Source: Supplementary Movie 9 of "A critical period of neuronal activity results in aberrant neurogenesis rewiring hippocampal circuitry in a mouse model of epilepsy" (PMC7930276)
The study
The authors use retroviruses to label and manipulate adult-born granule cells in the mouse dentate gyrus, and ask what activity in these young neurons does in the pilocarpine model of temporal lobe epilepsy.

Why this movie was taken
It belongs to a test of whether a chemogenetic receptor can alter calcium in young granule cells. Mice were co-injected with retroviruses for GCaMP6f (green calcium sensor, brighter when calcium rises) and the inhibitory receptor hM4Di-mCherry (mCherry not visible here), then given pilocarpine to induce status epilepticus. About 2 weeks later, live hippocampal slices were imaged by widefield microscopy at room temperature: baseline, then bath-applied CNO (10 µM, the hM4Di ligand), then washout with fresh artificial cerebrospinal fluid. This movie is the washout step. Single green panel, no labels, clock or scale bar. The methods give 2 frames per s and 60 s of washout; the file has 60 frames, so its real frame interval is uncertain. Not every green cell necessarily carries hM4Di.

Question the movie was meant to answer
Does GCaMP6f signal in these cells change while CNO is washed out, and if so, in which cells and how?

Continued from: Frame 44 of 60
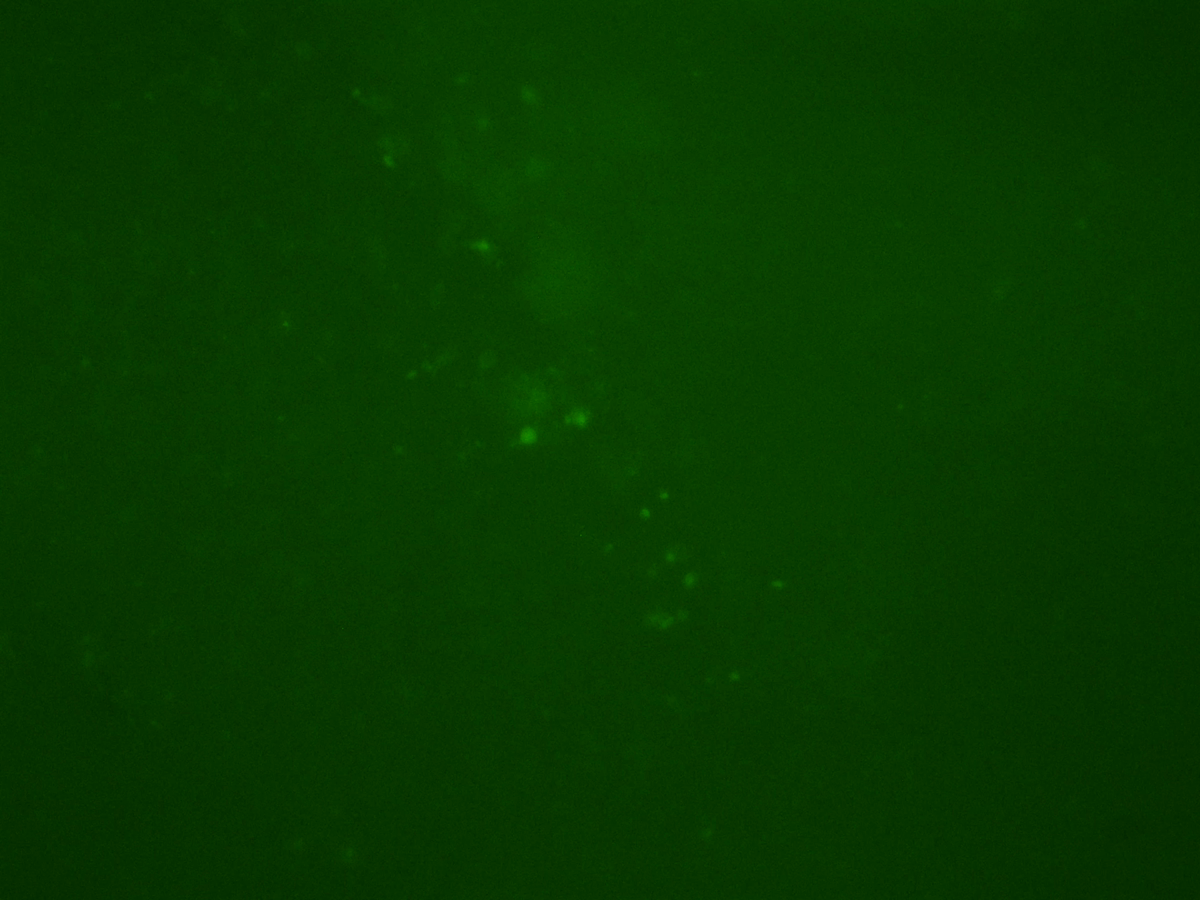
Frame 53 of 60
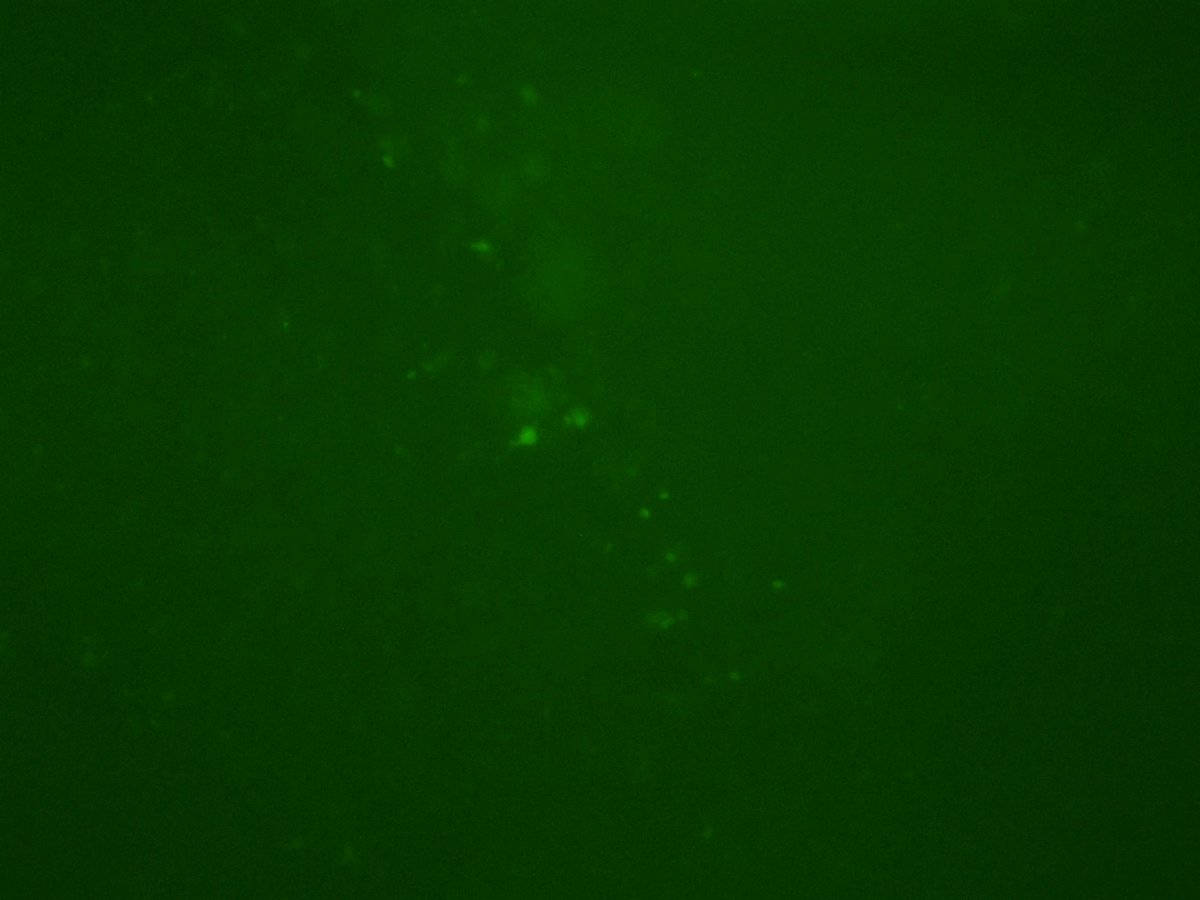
The young granule cell that fired twice is at rest: its position between the elongated cell and the bright pair stays dark in every frame from 45 to 53, so neither transient has led to a lasting calcium rise or a run of rapid bursts. The faint cell beside the hazy patch is quiet too, staying at its resting level throughout. Their activity is therefore intermittent, and washout does not carry them into continuous firing.

The brighter soma of the pair is the exception. It falls to its lowest point of this stretch at 45, springs back in one frame at 46, sags at 47 to 48, and returns to a high level at 49, 51 and 53, with its short process clearer at the high points. Its partner and the elongated cell hold level, so the swings belong to this cell. They return to about the same ceiling as before, which argues against a progressive rise and suggests frequent spiking with short pauses.

The other cells remain level, so late washout still brings no shared recovery of activity.

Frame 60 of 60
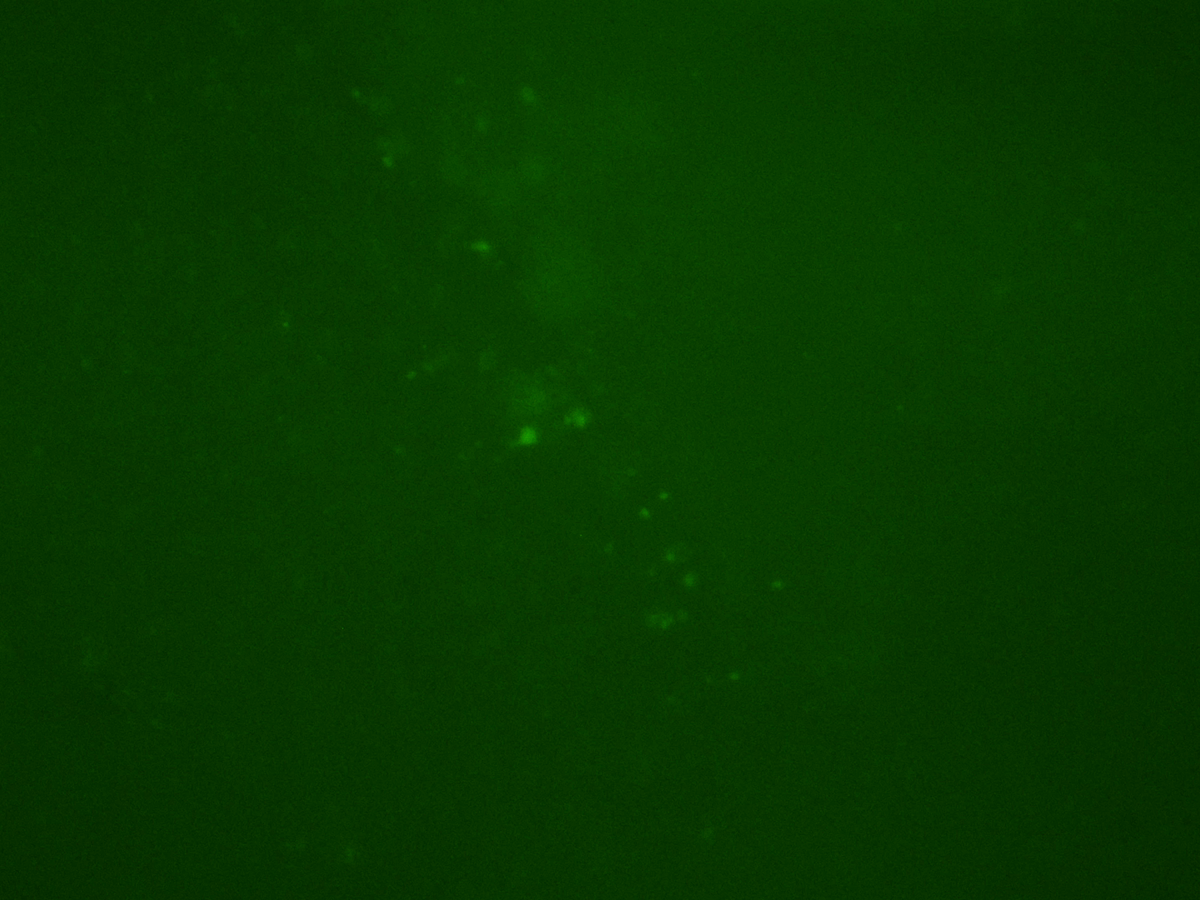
The faint young granule cell beside the hazy patch fires its strongest burst of the washout. At frame 56 its soma jumps, within one frame, to about two and a half times its resting signal, and a process running from it lights up as well; the signal then decays and is back to rest by 60. A fast whole-cell rise with decay over several frames fits a short burst of spikes, larger than this cell's earlier events.

The cell that produced the first two large transients stays dark through every frame from 54 to 60. The brighter soma of the pair dips at 55, recovers at 56 and dips once more at 57 before regaining its level. Its partner, the elongated cell and the small cells along the band hold level.

Across the movie, then, three labelled cells show calcium activity: one with two large transients, one with several small events ending in a stronger one, and one whose calcium swings almost throughout. There is no shared or sustained rise. These cells can fire during washout, but whether CNO had been silencing them needs their baseline and CNO records and their hM4Di status. The others' silence could reflect lingering inhibition, naturally sparse firing or spikes too few to detect.

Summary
Young adult-born granule cells normally fire sparsely. Depolarization opens voltage-gated calcium channels and GCaMP6f brightens until calcium is cleared. CNO-bound hM4Di should restrain this through Gi/o signalling, and washout should release it, perhaps slowly.

Three labelled cells are active, each in its own pattern. A cell almost dark at rest, between the elongated cell and the bright pair, lights at frame 21, peaks at 22 (about 11 to 21 s at 0.5 to 1 s per frame) and is near rest by 28. It fires again at frame 40, reaching about 40% of the first gain. The faint cell beside the hazy patch has small events at 23, 25, 35, 37 and 41, then its strongest at 56, when a process lights too. The brighter soma of the pair swings about twofold throughout, fading over several frames and recovering in one, as the kymograph shows, without a lasting trend. Its partner, the elongated cell and the small cells along the band show no transient, and no synchronous or sustained rise develops.

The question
The movie answers this largely. GCaMP6f changes in three cells, as brief, reversible transients in two and continual fluctuation in one, rather than a climbing baseline (compare frames 20, 22, 40, 41, 55 and 56 for the first two, and 35, 38 and 39 for the third).

On its own, the movie cannot show that CNO removal caused the firing. Supplementary Movies 7 and 8 show the same field and, from their numbering, are probably the baseline and CNO steps. In Movie 7 both transient-firing cells fire repeatedly. In Movie 8 the faint cell starts high, decays and is silent after about frame 10, and the other never fires. Their return here fits partial release from hM4Di, with the faint cell's events still smaller than in Movie 7. The bright soma fluctuates in all three movies, so it may lack the receptor or resist it. Receptor status and CNO on receptor-free cells are still needed, and weak spiking could be missed elsewhere.

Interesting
First, two active cells are nearly invisible at rest, while the third is among the brightest, so resting brightness does not predict activity. I am confident of this contrast, but not of its cause. Choosing cells by brightness would miss responders; mapping each cell's change over time, or a calcium-independent label, would avoid that.

Second, the faint cell rose one frame after both transients of the other cell, at 23 and 41. A shared input is possible, but its other events came alone and the pairing is not evident in Movie 7, so chance is likely. Longer recordings with glutamate and GABA receptor blockers would decide.

Third, the brighter soma's swings are probably real calcium: its process follows the soma while the partner close beside it stays steady, which argues against focus or compression. Frequent spiking with brief pauses would give the abrupt rises and slower falls. Cell-attached recording, or faster imaging with sodium or calcium channels blocked, would separate this from intrinsic calcium oscillation.

